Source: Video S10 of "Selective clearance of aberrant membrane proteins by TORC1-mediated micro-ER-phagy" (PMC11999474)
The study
The authors ask how budding yeast cells handle misfolded or excess ER membrane proteins under normal growth and under stress, including nutritional stress mimicked with the drug rapamycin.

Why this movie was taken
It gives a close view of an individual cell at higher time and depth resolution. The cells are probably doa10Δ atg1Δ, lacking an ER-associated degradation ubiquitin ligase and a core macro-autophagy protein, about 30 min after adding rapamycin (200 nM). Green is Deg1-Vma12-GFP, a misfolded ER membrane protein that builds up in doa10Δ cells. Magenta is FM4-64, which labels the vacuole (lysosome) membrane. Time-lapse 3D confocal: z-stacks with 0.25 µm sections, every 2.5 s. For speed, only the magenta channel was filmed during the series; both channels were taken at the beginning and end, so missing green in between does not mean the cargo is gone. Single panel, no clock; frames may be repeated. Scale bar 2 µm. The meaning of the yellow asterisk is not stated.

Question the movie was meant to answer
What does the vacuolar membrane do over seconds in rapamycin, and where is the GFP cargo relative to it at the start and end?

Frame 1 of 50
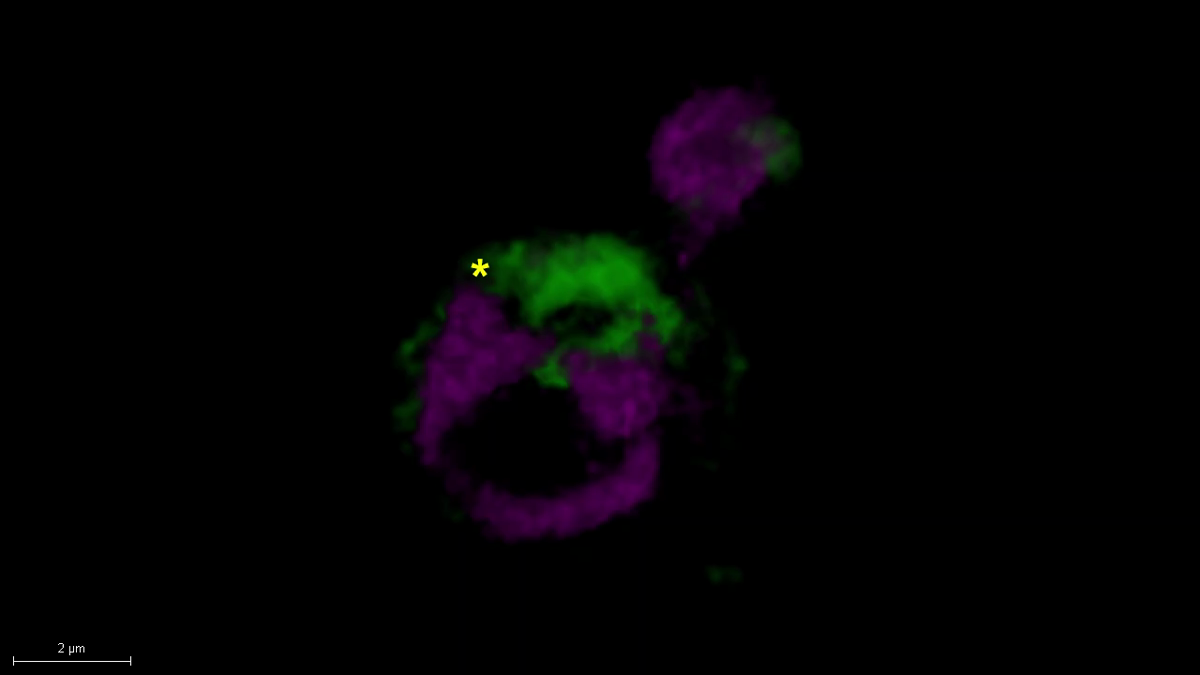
The system is a budding yeast cell's vacuole, its degradative lysosome, beside an ER overloaded with a misfolded membrane protein. Normally Doa10 ubiquitinates Deg1-Vma12 for proteasomal destruction. If this is the doa10Δ atg1Δ strain, that route is lost and Atg1-dependent macroautophagy is blocked too, so the protein accumulates in the ER. Rapamycin inhibits TORC1, mimicking starvation. The movie asks whether the vacuole's own membrane can then reshape to engulf ER, as in microautophagy.

About 30 minutes into the drug, the vacuole is a large compartment about 4 µm across, with FM4-64 in its membrane around an unlabelled lumen. Deg1-Vma12-GFP is concentrated in a thick mass against one side, partly enclosing a dark oval that is probably the nucleus, with fainter patches along the periphery suggesting cortical ER. A narrow tongue of cargo sits in a cleft between two vacuolar lobes, reaching the edge of the lumen. This could be an early invagination, but ER lying in a fold or above the vacuole would look similar, so uptake is not shown. A second, smaller vacuole, in a bud or neighbouring cell, has its own adjoining GFP patch and a thin FM4-64 tail pointing toward this cell.

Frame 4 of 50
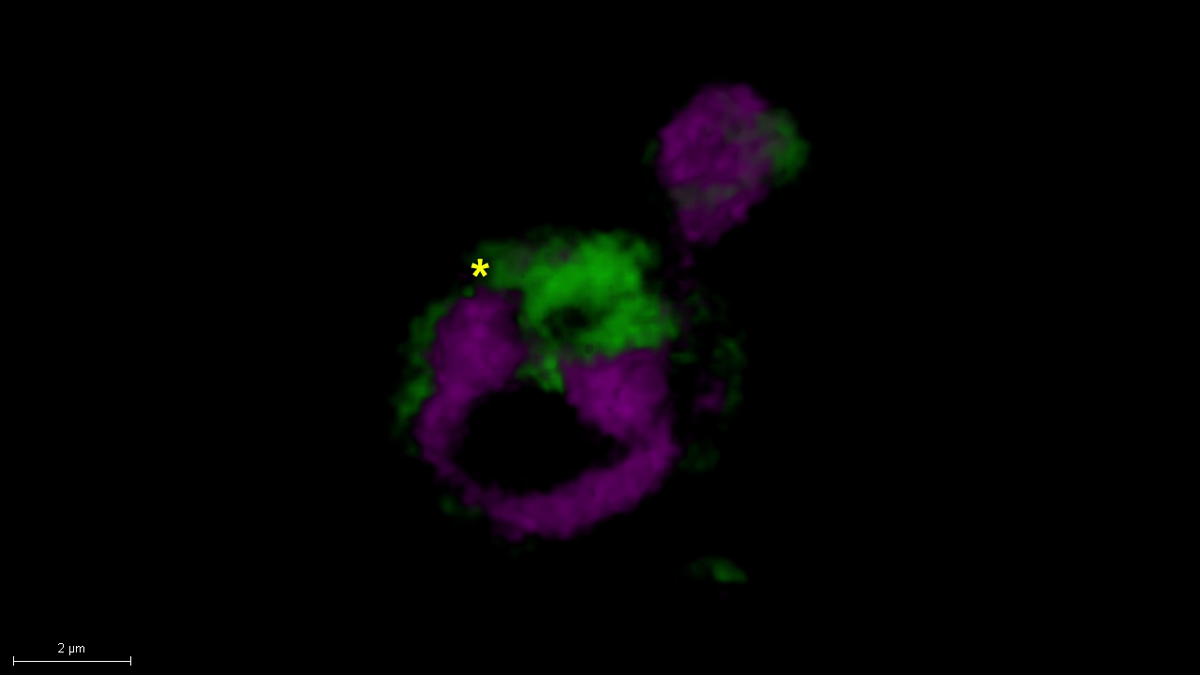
The vacuolar membrane changes shape within about 5 seconds. The first three frames repeat one image, and a clocked companion view of this cell puts this one 5 s later. The lobe beside the nuclear-side ER has rounded up and drawn back its pointed inner edge, while the opposite lobe holds its place and the FM4-64 rim looks more continuous around a smaller dark lumen. A low-tension membrane, or fluid and lipid shifting between lobes, could probably allow this.

The Deg1-Vma12-GFP tongue stays in the cleft and now joins the main ER mass more broadly. It has not moved deeper or pinched off, so uptake is still not shown. Strong cargo signal covers the membrane here: in the companion view without GFP, FM4-64 crosses the cleft below the ring and a fainter arch reaches over the cargo's outer side, near the asterisk. The cargo therefore already sits in a vacuolar cup, perhaps a pocket beginning to form.

Both markers brighten together across the cell, so the gain is more likely optical than new cargo. The dark oval in the ER has shrunk too much for a nucleus to do in seconds; it is either a different view of the nucleus or merely a gap between ER sheets.

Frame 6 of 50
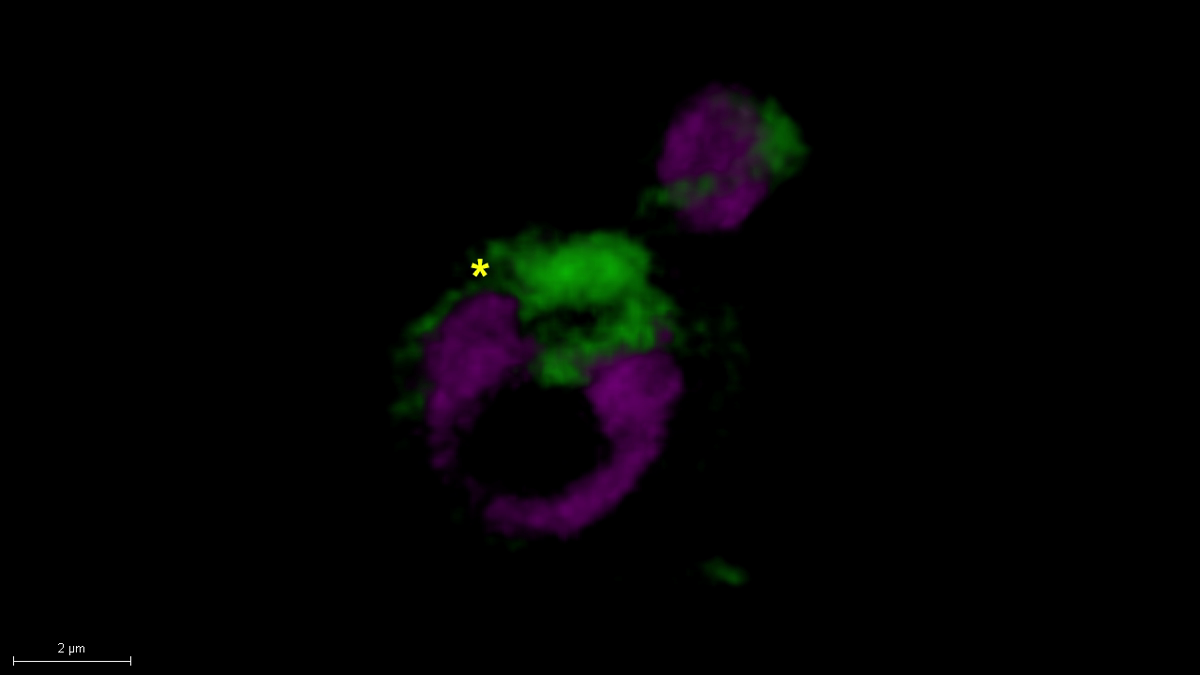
The vacuole and the ER around its cleft keep their partnership while their outlines shift again over another 5 s. The vacuolar lumen now looks rounder, growing from about 2.1 to 2.4 µm deep, as the lobe beside the nuclear-side ER loses its inward bulge and the opposite lobe tapers into a thinner, broken FM4-64 rim. A real rupture is unlikely because the vacuole stays open and round; the membrane there has more probably left the imaged depth.

Deg1-Vma12-GFP still fills the mouth of the cleft, now as a blunter, wider plug ending at the lumen's edge. It remains joined to the main ER mass, so the cargo has neither advanced nor separated, and this still fits ER filling a fold better than completed uptake.

The ER gap has widened again, consistent with a changing view of the nucleus or of space between ER sheets. FM4-64 signal drops by about a quarter while total cargo signal is steady, so the two markers do not simply dim together. The lobes may really have moved, but a small depth shift could add to the rim's thinning.

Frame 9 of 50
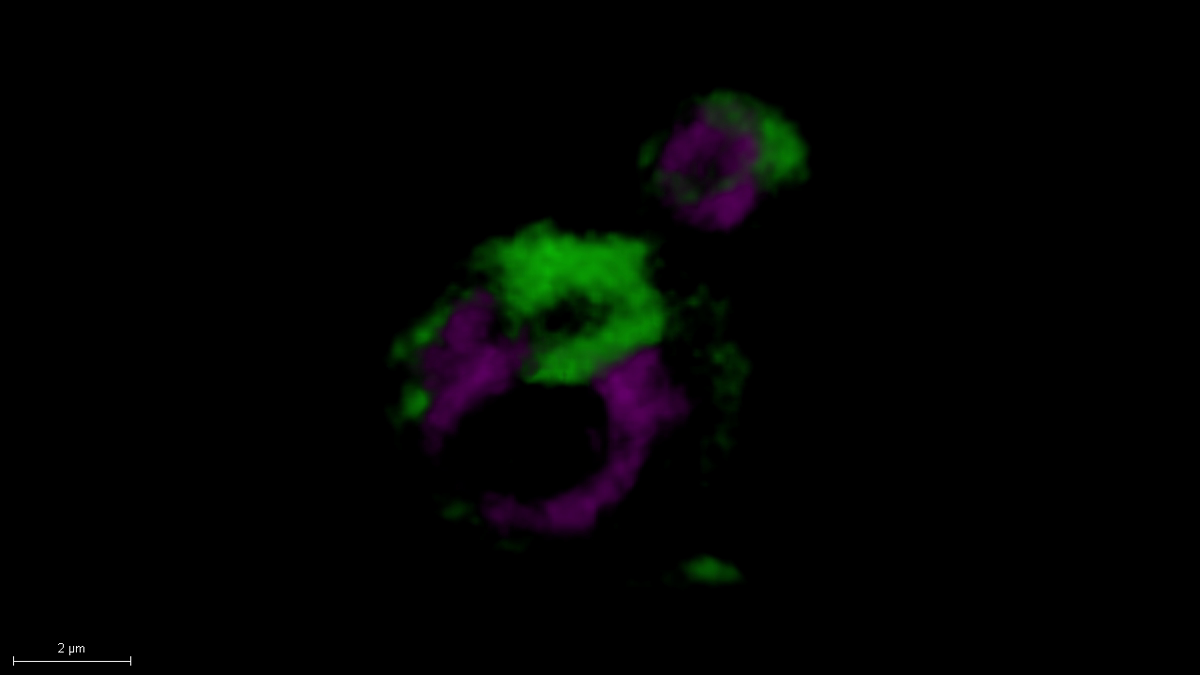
The misfolded Deg1-Vma12-GFP now reads as a thick, almost continuous ER ring pressed against the vacuole. That is what cargo in the perinuclear ER would look like: the opening is about 1 µm across, but blur thickens the rim inward, so the envelope itself could be nearer the size of a yeast nucleus. A gap between ER sheets is still possible. The "tongue" in the cleft has broadened into the vacuole-facing side of this ring. It ends flush with the lumen and stays outside it, so the frames still show close ER–vacuole contact, not uptake. FM4-64 is not visible along that contact, but strong GFP hides membrane there.

Cortical ER is clearer on both flanks, and the smaller vacuole changes from a filled patch to a rim around a dim lumen. Cargo signal rises by more than a third while FM4-64 falls by about as much in both vacuoles. Opposite changes throughout the field within about 5 s are more likely a shift in depth or display than delivery or loss, so the thinning and wider gap in the main FM4-64 rim are not evidence of remodelling.

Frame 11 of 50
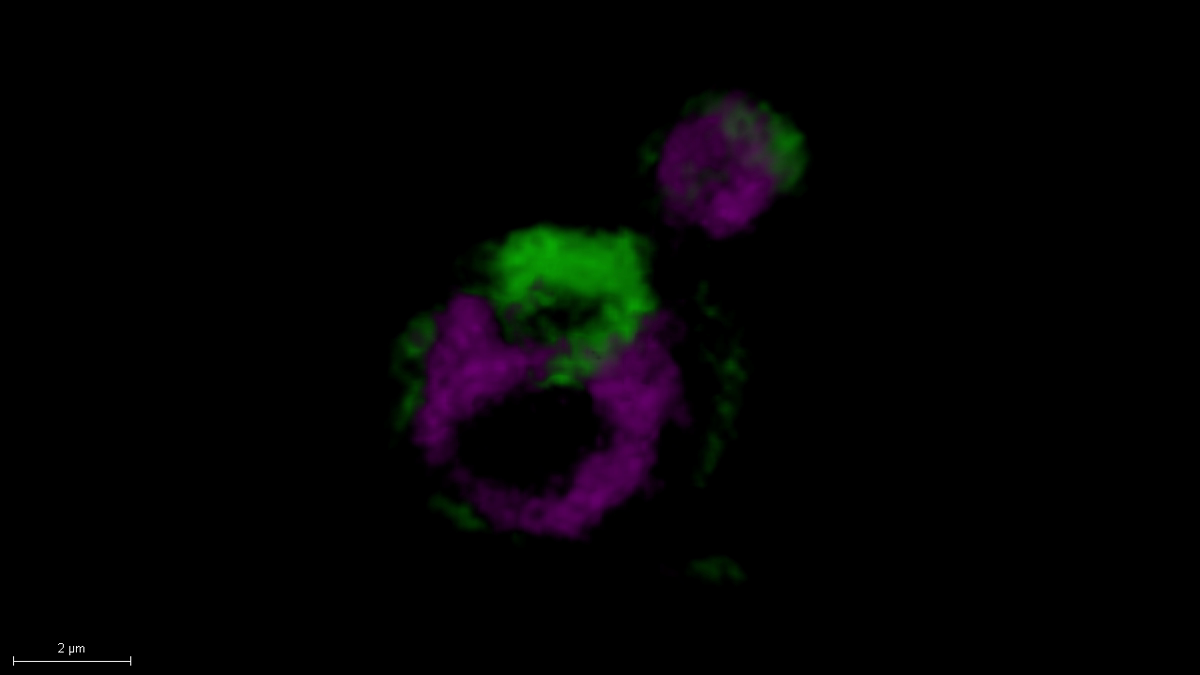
The vacuole cradles the cargo-rich ER, and its membrane can now be followed partway along their contact. FM4-64 extends from one lobe beneath the Deg1-Vma12-GFP ring, where the GFP has thinned, and almost meets the opposite lobe. This supports the idea that vacuolar membrane separates ER from lumen, although a small GFP patch still reaches the lumen's edge with no resolvable membrane over it. If the ring is perinuclear ER, the contact could be a nucleus–vacuole junction, but no junction marker is present. No cargo has detached into the lumen.

The FM4-64 rim is thicker and nearly closed around a smaller lumen, while the second vacuole fills in. Each new image is a later two-marker volume, about 5 s after the last, so these differences occur in time rather than by stepping through one stack. Real lobe movement is therefore possible, but the second vacuole filling in at the same moment fits a small depth shift too.

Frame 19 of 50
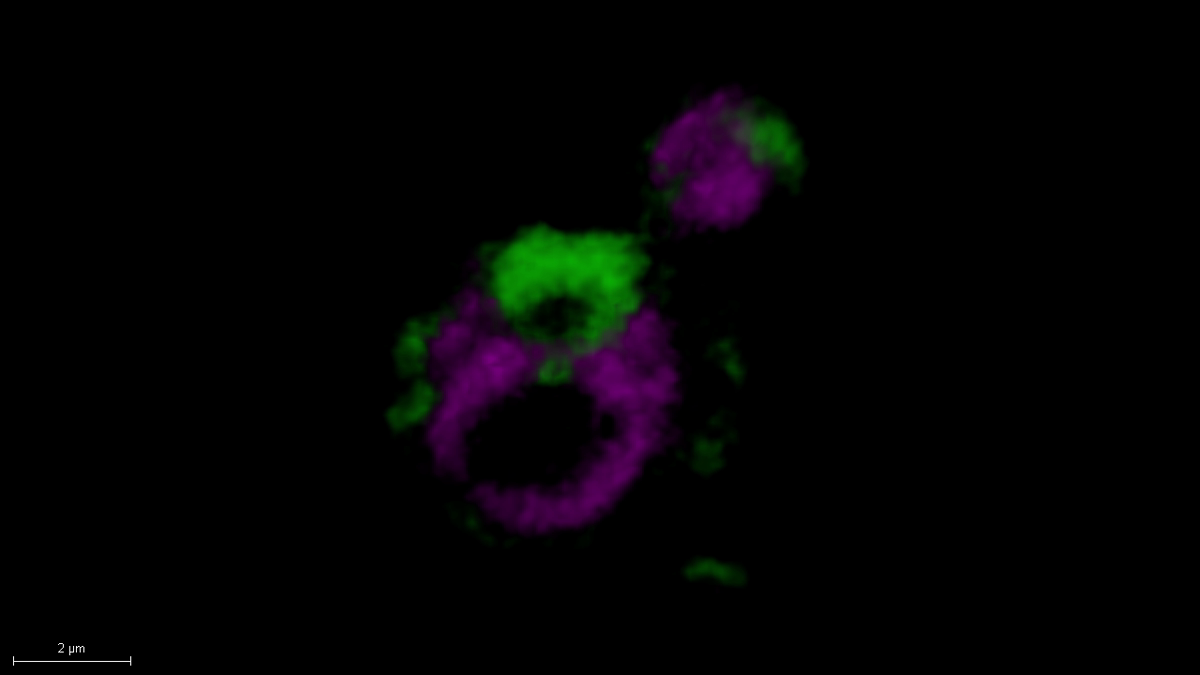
The cargo-rich ER now has a small outpost where it meets the vacuole. Deg1-Vma12-GFP there goes from a broad patch merging with the ring to a distinct knob about half a micrometre across, set between the two FM4-64-labelled lobes. It keeps this place through three successive volumes, about 10 s, so it is probably a real structure. The former "tongue" is not simply the near side of the ring, which now closes above it.

The knob could be ER, or a vesicle or whorl made from it, nestling into a vacuolar pocket, as expected early in microautophagy. FM4-64 from both lobes meets in the narrow zone between knob and ring, with faint GFP, as a closing neck might look; a separate body or overlap in depth remains possible. It is smaller than the 0.82 µm average reported for engulfed cargo under similar conditions (PMC12365329). The lumen stays free of GFP, so uptake is still not shown.

The lumen has narrowed from nearly 3 to about 2.5 µm wide over these volumes. Membrane drawn into the lobes could do this, but so could a section nearer the vacuole's cap.

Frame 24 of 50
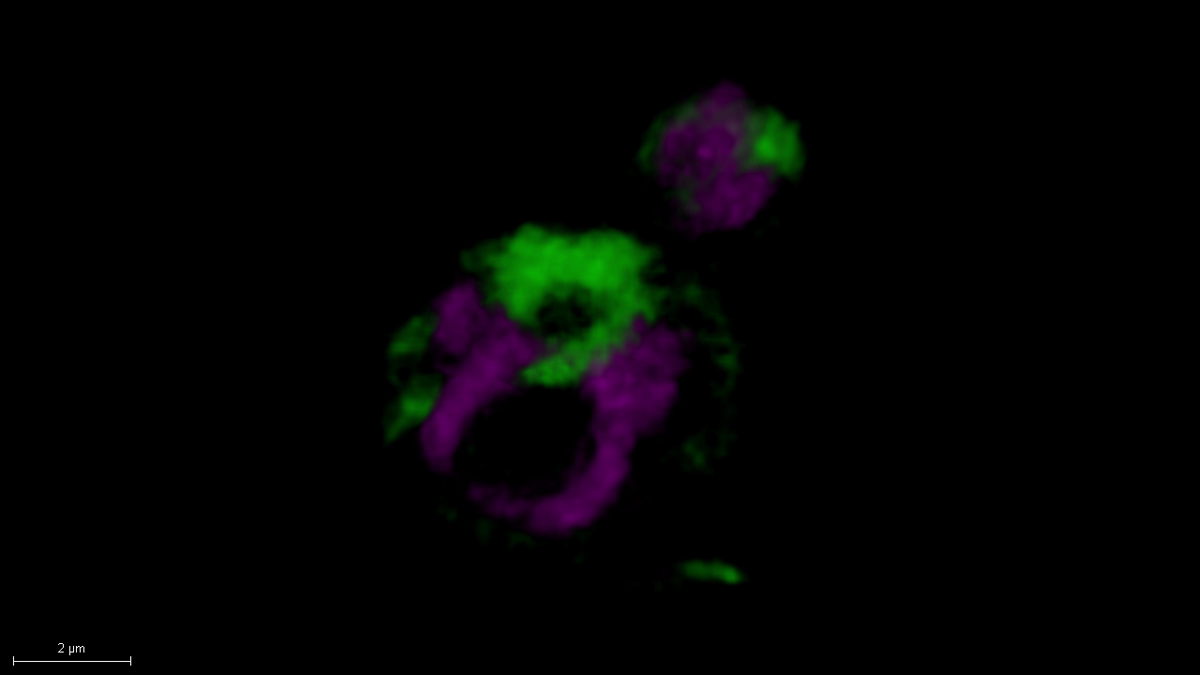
The cargo-rich ER at the vacuole now looks like one connected structure. The knob of Deg1-Vma12-GFP between the two vacuolar lobes first regains a faint bridge to the ring, then merges into an arm roughly half a micrometre thick. This arm runs from one flank of the ring, beneath its opening, to the edge of the lumen. Continuity argues against a finished, detached vesicle and favours an ER extension lying in the vacuolar cleft, so the separate "outpost" at frame 19 was probably a momentary or depth-dependent view rather than a step toward release.

FM4-64 flanks the arm on both sides, but no membrane is resolved over its tip, and the lumen remains free of GFP. ER may be pressing into a vacuolar pocket, as at the start of microautophagy, or simply resting in a fold. The cleft has joined and parted before, and cortical ER and the FM4-64 rim also vary here, so directed ingrowth is not shown.

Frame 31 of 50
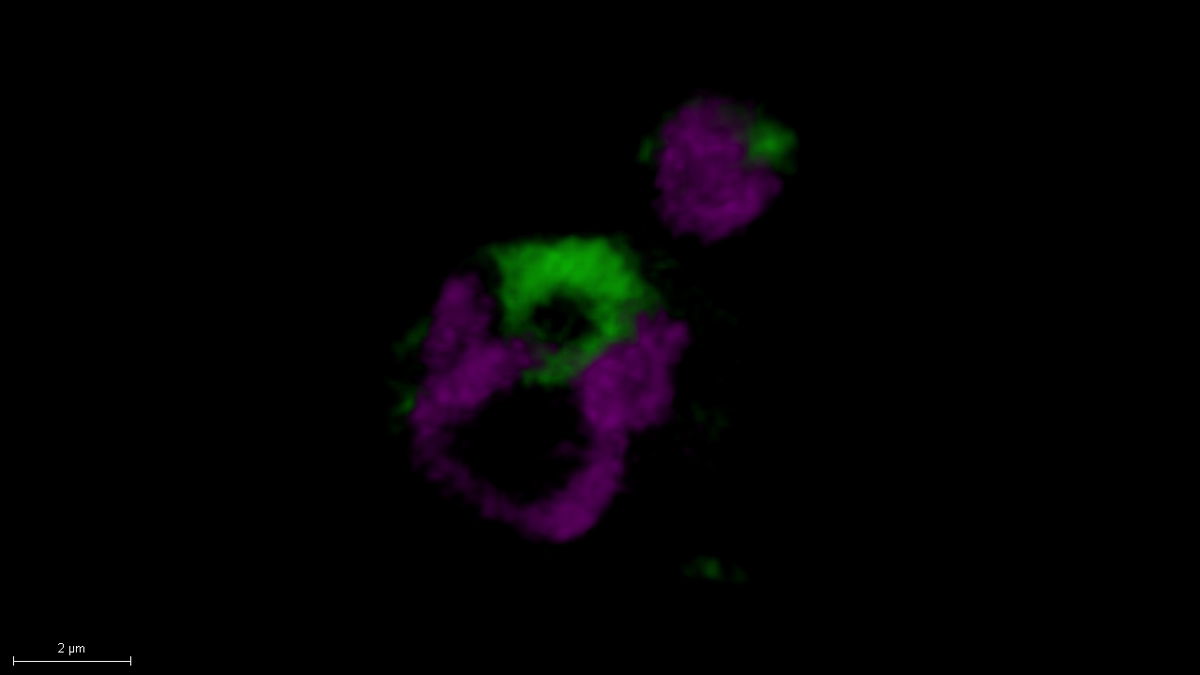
The vacuole keeps the ER extension clasped between its two lobes, but does not draw it further in. Deg1-Vma12-GFP at this site alternates again between a knob with a faint bridge, a thin sliver at the lumen's edge and, now, a slimmer arm joined to the ring. This reversible pattern over about 15 s supports a persistent ER projection whose connection is hard to resolve, not stepwise budding. FM4-64 from the lobe opposite the arm's base reaches in beneath the ring, yet no membrane is resolved across the arm's tip and no cargo appears in the lumen.

Cargo signal weakens in the ring, cortical ER and second vacuole's patch alike, by more than a third in one step, while FM4-64 stays at least as bright. A cell-wide loss this abrupt is not degradation, which would require delivery not seen here. Bleaching is also unlikely, because cargo signal has already dropped and recovered earlier (frames 9 to 16); a change in depth or display fits better. The lobe along the arm has also lengthened along the ring. The rim's gap has closed, but small depth shifts could do this too.

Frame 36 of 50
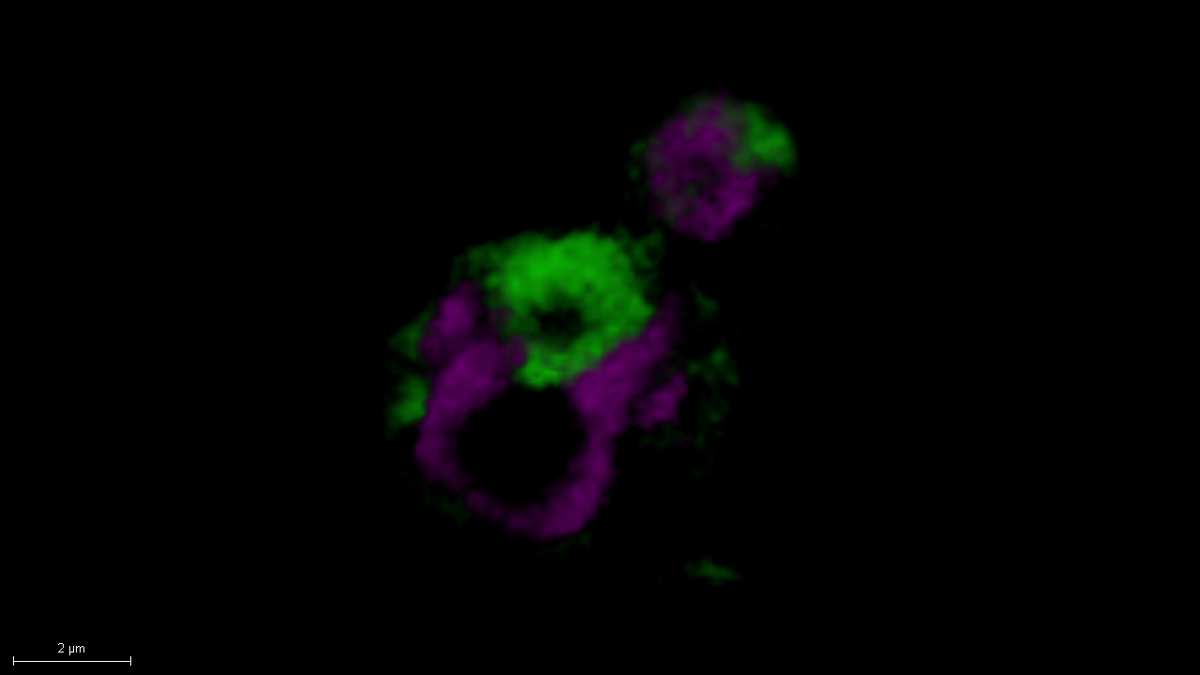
The vacuole still holds the ER extension at its edge without taking it in, while the lobes gripping it resolve into thinner pieces. The lobe along the arm goes from a solid FM4-64 patch to a band hugging the cargo-rich ER, plus a small strip split off on its outer side. These may be two walls of one lobe with a little lumen between them, or folds. The opposite lobe also parts into two pieces, and the main lumen becomes rounder and smooth-edged.

Deg1-Vma12-GFP in the cleft passes through another knob with a faint bridge before again forming a thick arm joined to the ring, and none enters the lumen.

Cargo signal recovers in the ring, cortical ER and second vacuole's patch within about 10 s, too fast and too widespread for new synthesis and not possible after bleaching. FM4-64 drops in the last step as GFP rises, and the second vacuole regains a dim centre, so a shift in depth or display is likelier. The lobe splitting spans successive volumes, but genuine movement remains unproven.

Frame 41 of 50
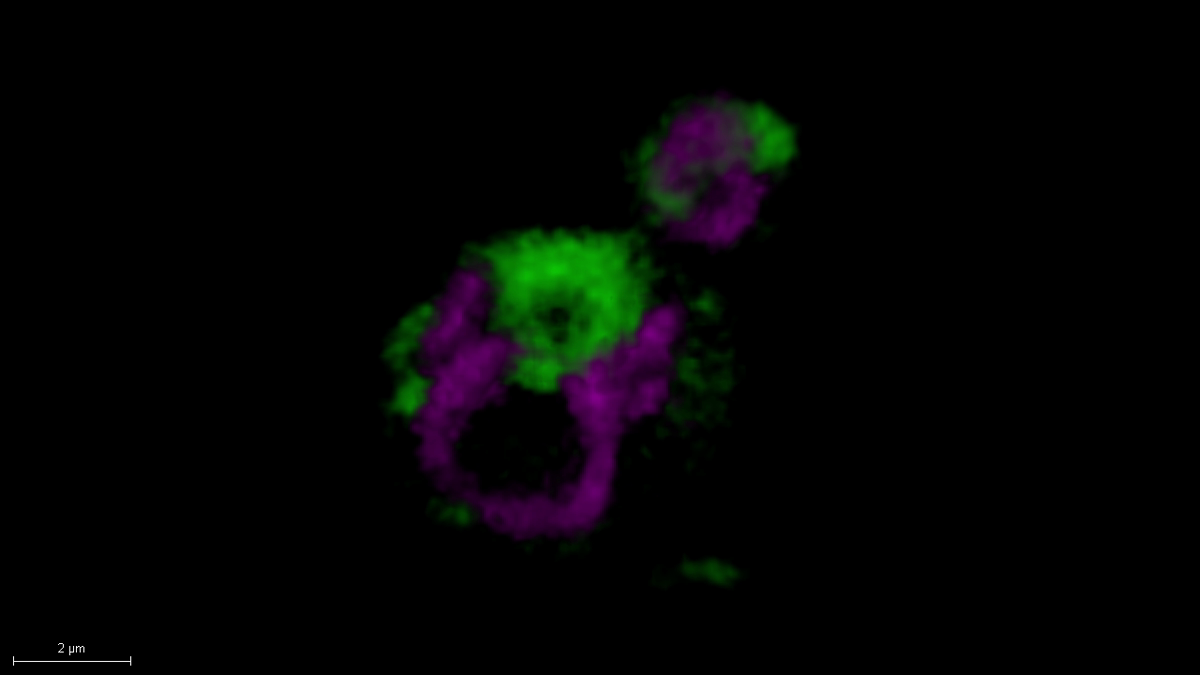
The vacuole still cups the cargo-rich ER from both sides without taking any of it in. FM4-64-labelled prongs run up both flanks of the Deg1-Vma12-GFP ring, and between them the ER extension dims, then returns as a blunt knob about half a micrometre wide, broadly joined to the ring. A stable contact fits this better than progressive budding. The few faint GFP specks in the lumen are near background and are not convincing delivered cargo.

The strip I called split off at frame 36 probably belongs to the lobe beside the arm: it first rejoins it around a small dark space, which then largely fills in. That favours a folded membrane or a small side compartment, though the space could hold lumen or cytosol.

The ring's opening narrows to a few tenths of a micrometre while the second vacuole gains a GFP arc and a broken rim. A depth change could explain both, so active membrane remodelling remains unproven.

